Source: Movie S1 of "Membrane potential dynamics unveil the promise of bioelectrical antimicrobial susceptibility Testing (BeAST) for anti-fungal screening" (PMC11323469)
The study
The authors apply a brief external electric field to budding yeast (Saccharomyces cerevisiae, haploid, W303 background), follow membrane potential with fluorescent dyes, and ask whether the response is related to the cells' capacity to proliferate.

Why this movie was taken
It shows proliferative cells, without inhibitor or UV exposure, stained with DiBAC4(3) (green). This anionic dye reports plasma membrane potential: signal per cell is higher when the membrane is more positive inside (depolarized) and lower when it is more negative. Cells sit on an agarose pad of minimal medium with glucose and dye, on a gold-electrode dish at 30°C. The stimulus is a 2.5 s alternating signal (100 Hz, ±1.5 V); its exact time in the movie is not stated. Single panel, widefield fluorescence, 100× objective. The printed clock runs from 0.00 to 20.00 min over 160 frames (about 7.5 s apart if evenly spaced). Scale bar 5 µm.

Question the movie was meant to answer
Does the DiBAC4(3) signal of proliferative yeast cells change around an electric stimulus, and if so how, when and where?

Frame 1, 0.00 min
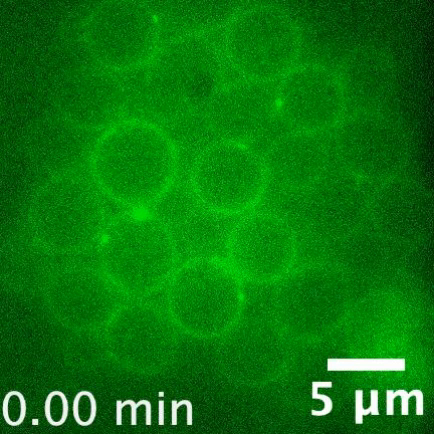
These are budding yeast, each a walled cell about 5 µm across whose plasma membrane holds a voltage. In yeast generally, the proton pump Pma1 spends ATP from glucose metabolism to export H⁺, making the inside negative. That voltage helps drive K⁺ uptake through Trk transporters and, with the pH gradient, nutrient uptake, while the channel Tok1 can release K⁺ when the membrane depolarizes. The anionic DiBAC4(3) is largely kept out by a negative interior, and enters and brightens on binding membranes and proteins if that voltage falls. The brief alternating field will impose a voltage across the membrane; the question is whether it shifts ion flow enough to leave a lasting change. In *Bacillus*, proliferative cells hyperpolarized after such a pulse whereas inhibited cells depolarized, so dye loss or gain are both worth watching for.

At this starting point the cells are probably polarized: most have a faint DiBAC rim and an interior no brighter than the dye-containing surroundings, and no cell in focus is filled with dye. The rim suggests dye bound at the cell surface; the few bright spots there could be dye aggregates or local membrane accumulations. Blur from cells outside the focal plane limits comparison between cells, and one frame gives no absolute voltage. No clear buds are visible, so proliferative status rests on the experimental conditions.

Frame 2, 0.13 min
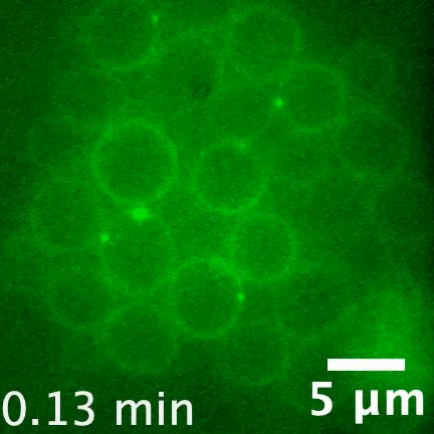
The yeast and their surroundings lose about a tenth of their DiBAC signal in these 8 s, too evenly to show a change in membrane potential. Rims, interiors and spaces between cells all fall by a similar fraction, and the dye-containing area without cells falls too. Bleaching at the start of illumination is the simplest cause, because light destroys dye everywhere at once, whereas hyperpolarization would act on dye held by cells. A small voltage change under it cannot be excluded. No in-focus cell fills with dye, so the cells are probably still polarized, with H⁺ export by Pma1 balancing inward leak.

In budding yeast the rim is itself informative: DiBAC staining of the membrane falls on hyperpolarization, and bleaching has to be corrected before it can be read as voltage (PMC4280105). The bright spots stay at the same places on the cell edges, which suggests dye held at the surface or between touching cells rather than freely diffusing aggregates. DiBAC must cross the membrane to report a change in the cytosol, so it lags voltage, and this pair cannot show whether the pulse has been given.

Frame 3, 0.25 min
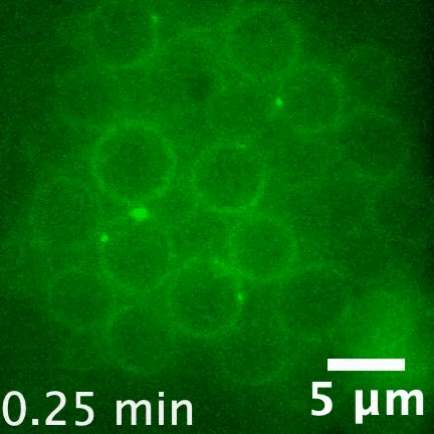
The yeast lose nearly another tenth of their DiBAC signal in 8 s, again together with the spaces between them and the area without cells. Hyperpolarization should lower cell signal relative to the surroundings, and that ratio does not move, so continued bleaching remains the simpler reading. In-focus cells keep a thin rim around an interior no brighter than the surroundings, and none is filling with dye, so there is no sign of the lasting depolarization that would follow loss of Pma1 pumping or a leaky membrane.

Small uneven changes in rim sharpness between neighbours probably come from focus. Dye expelled by the twenty or so cells in view could in principle alter the spaces between them, but not plausibly as fast and as evenly as this. The surface spots persist in place, supporting dye held there. Because the signal is already falling, any later voltage response will have to be judged against a sloping baseline.

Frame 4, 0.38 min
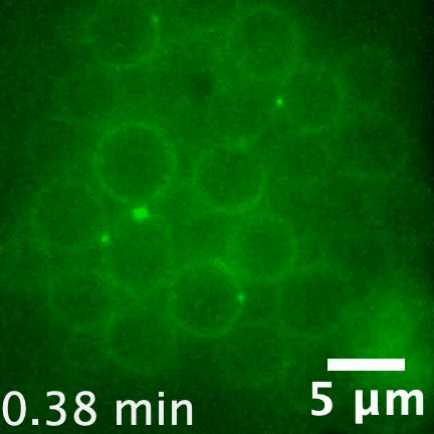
The yeast lose about another tenth of their DiBAC signal, bringing the loss to about a quarter in 23 s, still without a clear sign of a voltage change. Rims, interiors, spaces between cells and the area without cells fade together, as expected of bleaching from the onset of illumination. No in-focus cell is filling with dye, so nothing suggests depolarization from pump failure or membrane leak.

The spaces between cells are not a fully independent reference, because in this crowded widefield view they probably include blurred light from cells above and below; a hyperpolarization shared by the population could dim both. The matching fall where there are no cells makes that an unlikely main cause, though it could contribute. Bleaching should slow as the easily bleached pool shrinks, whereas a response to the pulse should break that smooth course. The surface spots persist in place, as expected if they hold bound dye that exchanges slowly.

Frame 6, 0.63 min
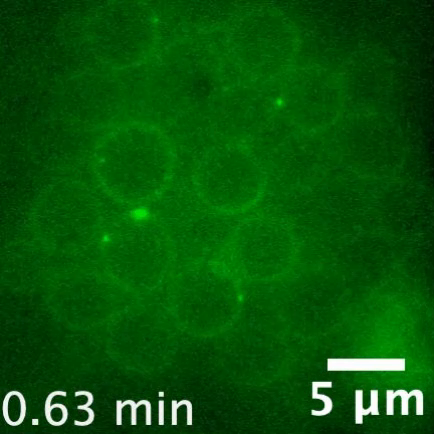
The yeast go on losing DiBAC signal, but more slowly: about 8% in these 15 s, against about a tenth per 8 s before. Cells, spaces between them and the area without cells slow together, which is how bleaching behaves as the exposed dye pool shrinks, and gives no separable voltage change. No in-focus cell is gaining interior dye, so nothing points to depolarization.

The one local difference is on the lower central cell, next to its upper neighbour, where a bright stretch of rim now looks like a rounded patch about 1 µm across. It could be a small bud, a membrane fold or a piece of another cell. A bud would not grow to that size in seconds, so a slight focus shift probably revealed something already there. If it is a bud, it should stay joined to that cell and enlarge over the 20 min, giving direct evidence of proliferation.

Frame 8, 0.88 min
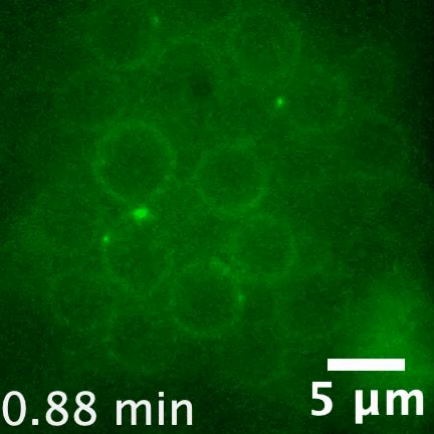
The yeast lose about another tenth of their DiBAC signal over these 15 s, still shared with the spaces between them and the area without cells, so there is no separable change in membrane potential. The loss now runs at about 5% per 8 s, a slope against which a response could be recognised. No in-focus cell gains interior dye. With nearly a minute elapsed, a sustained, large depolarization from the start would probably have begun to show as dye entry, so it looks unlikely; a small hyperpolarization is harder to exclude beneath the bleaching.

The patch on the lower central cell now lies along that cell's upper rim, near its neighbour, as a short thickened stretch rather than a separate rounded outgrowth. That weakens my bud suggestion: dye held in a membrane fold or at the cell contact is more likely. Its outline varies over seconds, which fits focus changes rather than growth. Proliferation therefore remains unseen here, as expected over 15 s when a yeast cell cycle takes well over an hour.

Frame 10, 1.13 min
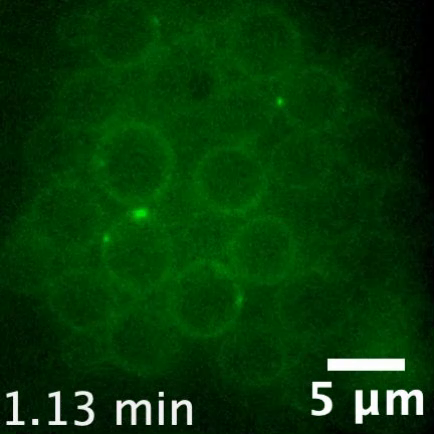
The yeast and their medium abruptly lose DiBAC light between 1.01 and 1.13 min, the likeliest time of the electric pulse. The group dims by about 14% within 8 s, after losing only 3 to 6% per frame since about half a minute. The area without cells at the edge of the group loses far more, about two thirds of its signal, and the haze beyond the lower cells mostly goes in the same frame. The sudden loss is therefore mainly from dye in the medium or from out-of-focus light, and is too fast and too widespread to be dye leaving polarizing cells.

The in-focus cells keep their places, and their rims stand out from their interiors as strongly as before. A focus jump is therefore unlikely, and membrane-bound dye was not lost at once. In companion movies of stimulated cells with the cationic dyes ThT and TMRM, the medium also dims in a single frame, which supports an effect of the pulse on the dye solution, perhaps through reactions at the gold electrodes; electrolysis is a recognised concern in this kind of dish (PMC6511025). No cell fills with dye. Any voltage response should follow in the cells over the next minutes, but less dye outside will also draw dye out of them without any voltage change.

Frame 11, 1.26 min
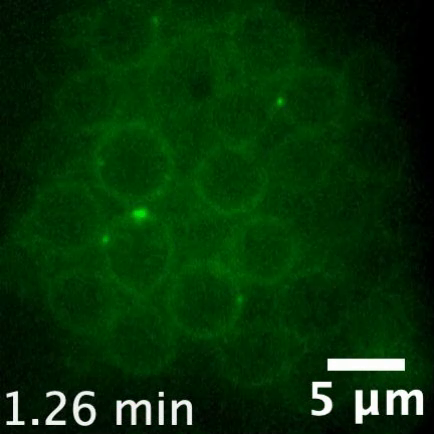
The yeast lose about another tenth of their diffuse DiBAC signal in the 8 s after the abrupt drop, more than twice the fractional rate just before it. Dye may now be leaving the cells: a more negative membrane would expel this anion, perhaps through K⁺ efflux or stronger H⁺ pumping, and less dye in the medium would pull it out even at constant voltage.

Interiors and the spaces between cells fall by the same fraction, so no cell becomes selectively emptier. The rims stand out from the interiors almost as before, which argues against a general focus change. The haze and the area without cells also keep darkening, so part of this loss is still outside the cells. No in-focus cell gains dye, so depolarization has no support. If cells are hyperpolarizing, their rims should now lose dye as well.

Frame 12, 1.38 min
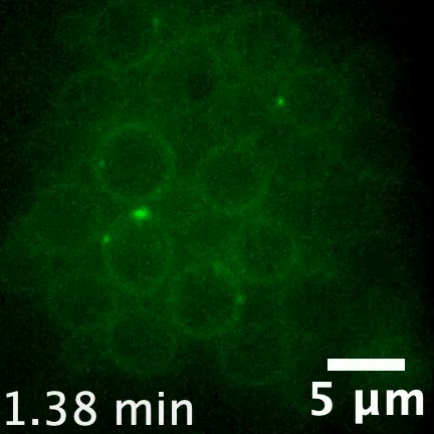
The yeast lose a further 13% or so of their diffuse DiBAC signal in 8 s, and their rims now fade as well, by a similar fraction across the group. In budding yeast, weaker DiBAC staining of the membrane is the expected sign of hyperpolarization (PMC4280105), so this could be the start of a response to the probable pulse. Interiors and the spaces between cells dim together, however, so bleaching and re-equilibration with a dye-poorer medium predict the same. No in-focus cell fills with dye, so depolarization remains unsupported.

The surface spots stay about as strong above their surroundings while the diffuse signal falls. Simple lamp dimming should lower both, so a loss of mobile or loosely bound dye fits better, with tightly bound dye remaining in the spots. If more negative membranes are excluding dye, the decline should continue for minutes in cells whose outlines stay sharp.

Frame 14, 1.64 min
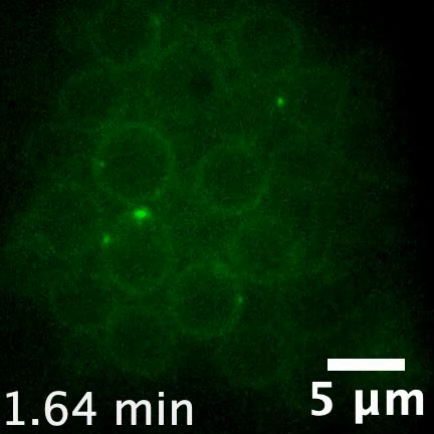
The yeast lose about 15% more diffuse DiBAC signal over these 15 s, faster than before the abrupt drop but still not separable into cell and surroundings. The large cell above the brightest spot is a useful test because its rim stays distinct: its interior and the space beside it fall by the same fraction, so there is no selective loss from the cytosol. Slow hyperpolarization of the whole group, dye following a poorer medium and bleaching all fit. No in-focus cell fills with dye, so neither a lasting pump failure nor a leaky membrane is indicated.

The cell below the brightest spot and the lower cells are as clear or clearer at 1.51 min and then blur, too quick and reversible for dye crossing membranes; focus or slight tilt explains this better. Such flicker means that only trends shared by many cells over many frames should be read as membrane potential.

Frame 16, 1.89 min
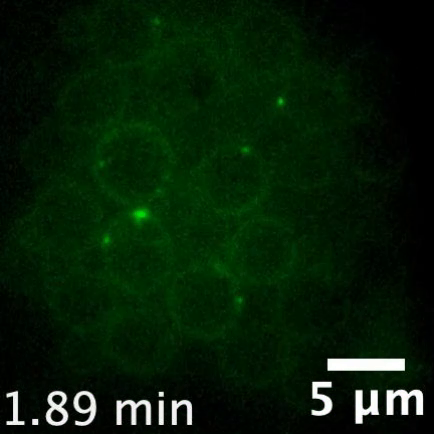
The central yeast cell gains a concentrated patch of DiBAC on its upper rim over these 15 s, but this is not evidence that its membrane voltage changed. A cell this small is electrically almost uniform once any field is off, so depolarization should load dye throughout the interior, which goes on darkening. A faint haze was already there at 1.64 min; it became a blurred spot by 1.76 min and a compact one by 1.89 min. Something moving into focus fits best: a dye clump settling on the wall, or a deposit or membrane fold already on the cell. New local dye binding is possible too.

The diffuse signal falls by about a sixth in cells and the spaces between them together, and the rims fade with it, the central cell's no more than the others'. The sustained loss after the probable pulse fits a slow hyperpolarization shared by the group, but also bleaching and dye leaving into a dye-poorer medium.

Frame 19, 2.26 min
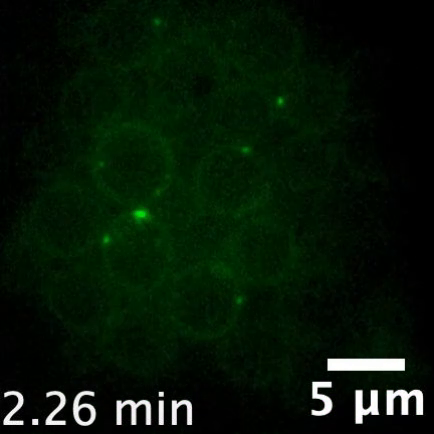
The yeast lose about a quarter of their remaining diffuse DiBAC signal over these 22 s, a decline compatible with slow hyperpolarization but not specific to it. The large cell above the brightest spot shows why: its interior, its rim and the spaces around it all weaken together, so dye is not being lost from the cytosol alone. In yeast the rim should also fade on hyperpolarization, so this does not count against a voltage change; it only fails to separate one from bleaching or from dye following a poorer medium. The small spots, less likely to be saturated than the brightest one, lose less, as tightly bound dye would. No in-focus cell fills with dye, so depolarization remains unsupported.

The central cell keeps its compact upper patch in place even as its outline flickers, which favours a deposit or fold attached to the wall over a drifting clump. The patch above the lower central cell broadens and blurs while other outlines change differently, again pointing to focus or tilt, not bud growth.

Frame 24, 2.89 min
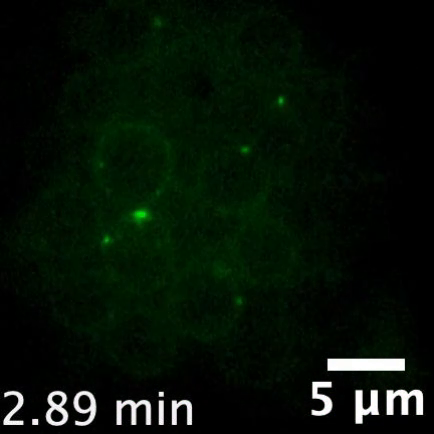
The yeast lose about another quarter of their diffuse DiBAC signal over these 38 s, gradually and across the group. The loss that quickened at the probable pulse has now lasted nearly two minutes, long enough for dye to be leaving slowly hyperpolarizing cells. It is also slowing, as it would if the cells were approaching a new dye equilibrium or if bleaching were running short of dye. Cells and the spaces between them still fade together, so these remain unresolved. No in-focus cell fills with dye, so sustained depolarization looks increasingly unlikely.

Rims fade by less than the diffuse light over this interval, so membrane or wall dye is retained a little better than dye in the medium and out of focus. The central cell's outline is faint but not lost, and its compact patch stays, again suggesting a surface deposit that holds dye independently of voltage. Outlines flicker between frames in different directions in different cells, which fits focus rather than dye exchange.

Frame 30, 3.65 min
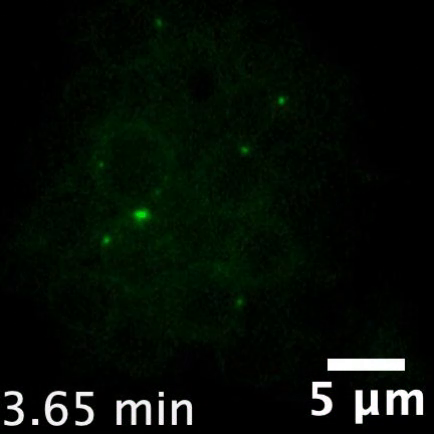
The yeast lose about a third of their remaining diffuse DiBAC signal over these 45 s, smoothly and across the group. Cells and the spaces between them still dim together, so slow hyperpolarization, dye following a poorer medium and bleaching remain unresolved. At equilibrium, free DiBAC inside a cell falls about tenfold for each 60 mV of added negativity, and in direct proportion to the dye outside; well-polarized cells would have little cytosolic dye left to lose, and much of this dimming may be surface-bound or out-of-focus dye. No in-focus cell fills with dye, so sustained depolarization stays unsupported.

The rims lose much less than the diffuse light, so the outlines become relatively clearer. The large cell above the brightest spot still has a distinct rim at 3.65 min, and flicker in the lower central cell's rim is small and reversible, as focus would give. The surface spots hold their places and most of their signal, as expected of tightly bound dye. The patch above the lower central cell has not enlarged, giving no sign of bud growth.

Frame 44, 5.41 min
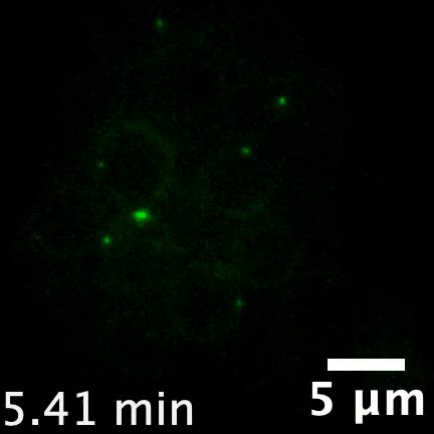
The yeast lose about half of their remaining diffuse DiBAC signal over these 1.8 min, but nearly all of it in the first minute or so; by the end the loss has almost stopped. If the cells have hyperpolarized, perhaps with H⁺ pumping outrunning inward leak or K⁺ leaving, they are now approaching a new steady dye level. Bleaching that is running short of dye, or cells coming to equilibrium with a dye-poorer medium, would level off in the same way.

The large cell above the brightest spot keeps a visible rim around a darker interior. That is the direction expected if dye leaves the cytosol, although less out-of-focus light would also do it. The small spots dim only modestly, as tightly bound dye would. The area without cells has reached the display's black level, so further dye loss there cannot be followed. No in-focus cell fills with dye, so sustained depolarization remains unsupported.

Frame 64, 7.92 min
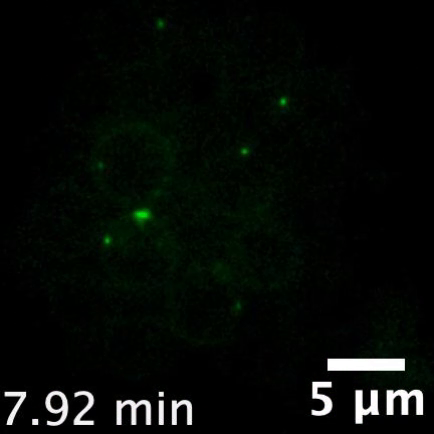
The yeast hold their lowest DiBAC signal during these 2.5 min: the decline has ended, and cells and spaces between them stay near one twentieth of their starting display level. If the cells have hyperpolarized, this could be a new steady state, with H⁺ export again balanced by inward leak and little cytosolic dye left to expel. Bleaching balanced by fresh dye from the pad would look the same, and the signal is near the display's black level. The large cell above the brightest spot keeps a faint, nearly complete rim around a dark interior, so its membrane still excludes the dye.

No in-focus cell fills with dye, so there is no sign of late depolarization. The lower central cell regains part of its lower rim while its small spot weakens, a mixed change that fits focus or tilt. The patch above it has not enlarged, so bud growth remains unseen.

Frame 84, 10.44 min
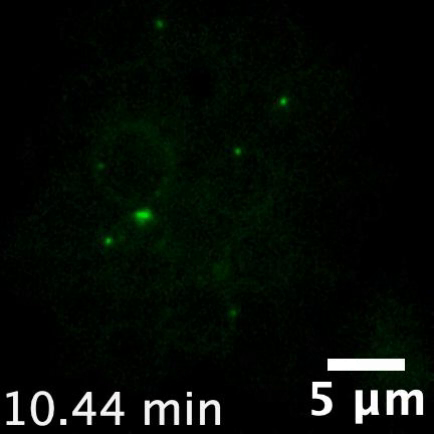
The yeast now regain a little DiBAC signal, about a fifth above their lowest level, shared by interiors, the spaces between cells and the haze beyond the lower cells. Because the gain is not confined to cells, fresh dye spreading from the pad is more likely than depolarization, though a small relaxation of the voltage could add to it. The large cell above the brightest spot keeps a faint rim around a dark interior, and no in-focus cell fills with dye.

The lower central cell itself moves: its outline and its surface spot shift together by over half a micrometre, mostly after about 8.7 min, and away from the patch above it. The patch stays behind, so it is not a bud joined to that cell. The central cell's spot instead jumps by about a quarter of a micrometre near 8.2 min while its outline stays put, so that cell turned or the deposit slid. Separate timing and directions rule out simple stage drift; settling, a growing neighbour or pad deformation could push cells. None of these shifts reports voltage.

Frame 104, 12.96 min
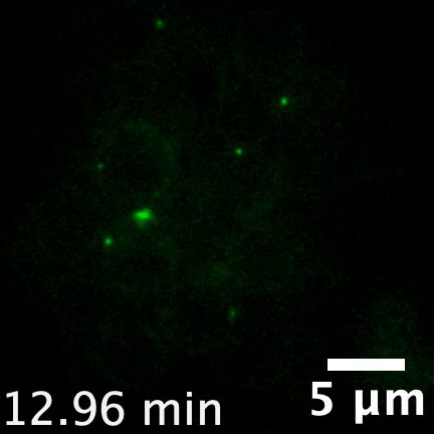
The yeast regain a little more DiBAC signal, roughly another seventh over 2.5 min, still in interiors, spaces between cells and the haze alike. Fresh dye arriving from the pad explains so even a gain best; a slow relaxation of the membrane toward a less negative voltage could contribute but cannot be separated. The signal remains far below its starting level. A sizeable depolarization should make whole cells stand out from their surroundings, and none does.

The large cell above the brightest spot keeps most of its rim around a dark interior; small losses of part of it suggest focus or noise rather than dye leaving a nearly isopotential cell. The lower central and central cells now barely move, so they have probably settled. The patch between the cells has not enlarged, and no bud growth is visible.

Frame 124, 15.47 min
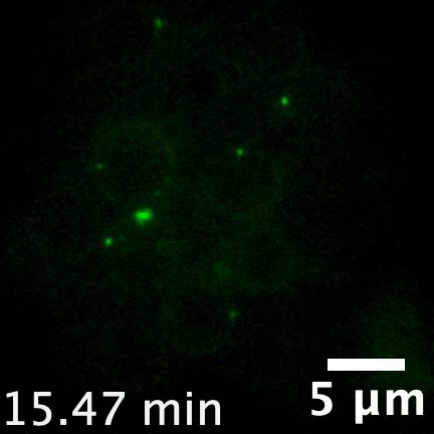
The yeast continue their slow regain of DiBAC signal, by about a tenth over these 2.5 min, seen in all the cells measured and in the spaces between them. The area just beyond the cells begins to emerge from black as well, which favours dye returning to the medium over dye entering depolarizing cells. Depolarizing cells should instead make their interiors stand out, and these do not.

The large cell above the brightest spot shows its fuller rim again by 13.33 min and keeps much of it around a dark interior, so its membrane still excludes the dye. Repeated illumination could eventually damage membranes or starve Pma1 of ATP; no cell shows the whole-cell dye loading expected from severe damage. The cells therefore appear to stay polarized. No bud growth is visible.

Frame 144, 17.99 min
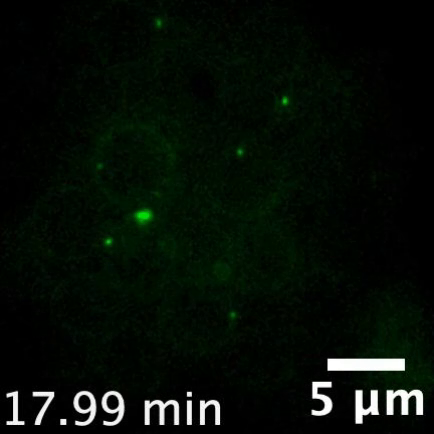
The yeast regain slightly more DiBAC signal over these 2.5 min, under a tenth, continuing the even rise of cells, spaces between them, haze and nearby medium. The steadiness over several minutes makes flicker an unlikely cause; dye resupply from the pad is the simplest one, with a small loss of membrane voltage still possible. The large cell above the brightest spot ends with a nearly complete thin rim around a dark interior, as expected if its membrane stays intact and excludes the dye. No delayed whole-cell depolarization appears.

The patch above the lower central cell appears as a rounded disc about 1 µm across, now standing clear of that cell's rim, and it is no larger than before. A growing yeast bud would stay joined to its mother and usually enlarge noticeably in this time, so a cell fragment or a dye-holding deposit between cells is more likely.

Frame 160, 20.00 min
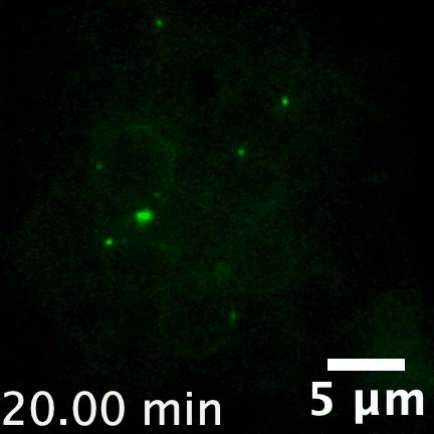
The yeast end the movie still dim but slowly regaining DiBAC: since the lowest point at about 6 to 7 min the diffuse signal has risen by about four fifths, to roughly a tenth of its starting display level. The large cell above the brightest spot still surrounds a dark interior with a rim, and no cell has filled with dye. The central cell's outline comes and goes between 18.99 and 20.00 min, so these rim changes look like focus or noise. The small disc above the lower central cell has not enlarged, leaving no evidence of bud growth.

Over 20 min the cells show an initial fade that fits bleaching, an abrupt loss of medium dye between 1.01 and 1.13 min that probably marks the pulse, a faster loss to about 5 min, a low point, and a slow shared rise. The loss fits hyperpolarization and argues against large, sustained depolarization, but a dye-poorer medium and bleaching could give much of the same curve. Unstimulated cells imaged identically, with background-corrected single-cell traces, would be needed to attribute the loss to voltage.

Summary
Budding yeast keep their interior negative mainly through H⁺ export by Pma1, balanced by inward leak and K⁺ movement. The anionic DiBAC4(3) is largely excluded until that voltage falls. At 0.00 min the cells have dye-marked rims and interiors no brighter than their surroundings, so they are probably polarized. The signal then follows four stages. It first fades by about 40% in 1 min, evenly in cells, spaces between them and medium, as bleaching would. Between 1.01 and 1.13 min it drops abruptly, most in the medium without cells, while the rims keep their strength. The cells then lose dye faster than before, slowing to a low point at about 6 to 7 min. Finally the signal rises slowly to 20.00 min, to nearly twice that low point but only about a tenth of the start.

The abrupt drop probably marks the pulse: companion movies with the cationic dyes ThT and TMRM show a similar single-frame loss of medium light. A more negative membrane, through K⁺ efflux or stronger H⁺ pumping, would then expel DiBAC over minutes, but cells would also lose dye simply because less is left outside, and bleaching adds to both. No in-focus cell fills with dye, which argues against large, sustained depolarization. Bud growth is not established.

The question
The movie answers this partly. DiBAC signal does change around a probable stimulus at 1.01 to 1.13 min: it drops at once, mainly outside the cells, then falls in the whole group for about 4 min (1.13 to 5.41 min), with no visible depolarization. The direction is compatible with hyperpolarization, and in the ThT companion movie the cells brighten severalfold after the drop, as that cation should in more negative cells. In DiBAC alone the voltage part is not isolated: the fade began before the pulse, rims, interiors and spaces between cells weaken together, and medium dye itself changed. The late rise (7.92 to 20.00 min) is shared by cells and surroundings, so dye returning from the pad is likelier than depolarization. Background-corrected cell traces and unstimulated cells under identical illumination could separate these explanations.

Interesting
1. The lower central cell moved bodily. Its outline and surface spot travel together by just over 1 µm by 20.00 min, mostly between about 8.7 and 10.4 min, and leave behind the small disc that once lay on its rim. The disc stays about 1 µm across, so it is not a growing bud of that cell. Confidence is high for movement, low for cause: neighbour growth, settling or pad deformation could push it. Wall labelling with z-stacks would test this.

2. The pulse may change the dye solution as well as the cells. The medium loses about two thirds of its displayed light in one frame, perhaps through reactions at the gold electrodes. Confidence is high for the drop, moderate for the pulse as its cause. Stimulating a dye-containing pad without cells, with the pulse time recorded, would test this.

3. Surface deposits outlast the diffuse signal, and the haze beyond the lower cells drops with the medium and slowly returns. The deposits may be dye aggregates, or wall or membrane sites that bind DiBAC tightly; the haze may be an out-of-focus dye-loaded cell or a dye clump. Identity is unknown in both cases. Co-staining for wall, eisosomes and viability, dye washout and z-stacks would help distinguish them.

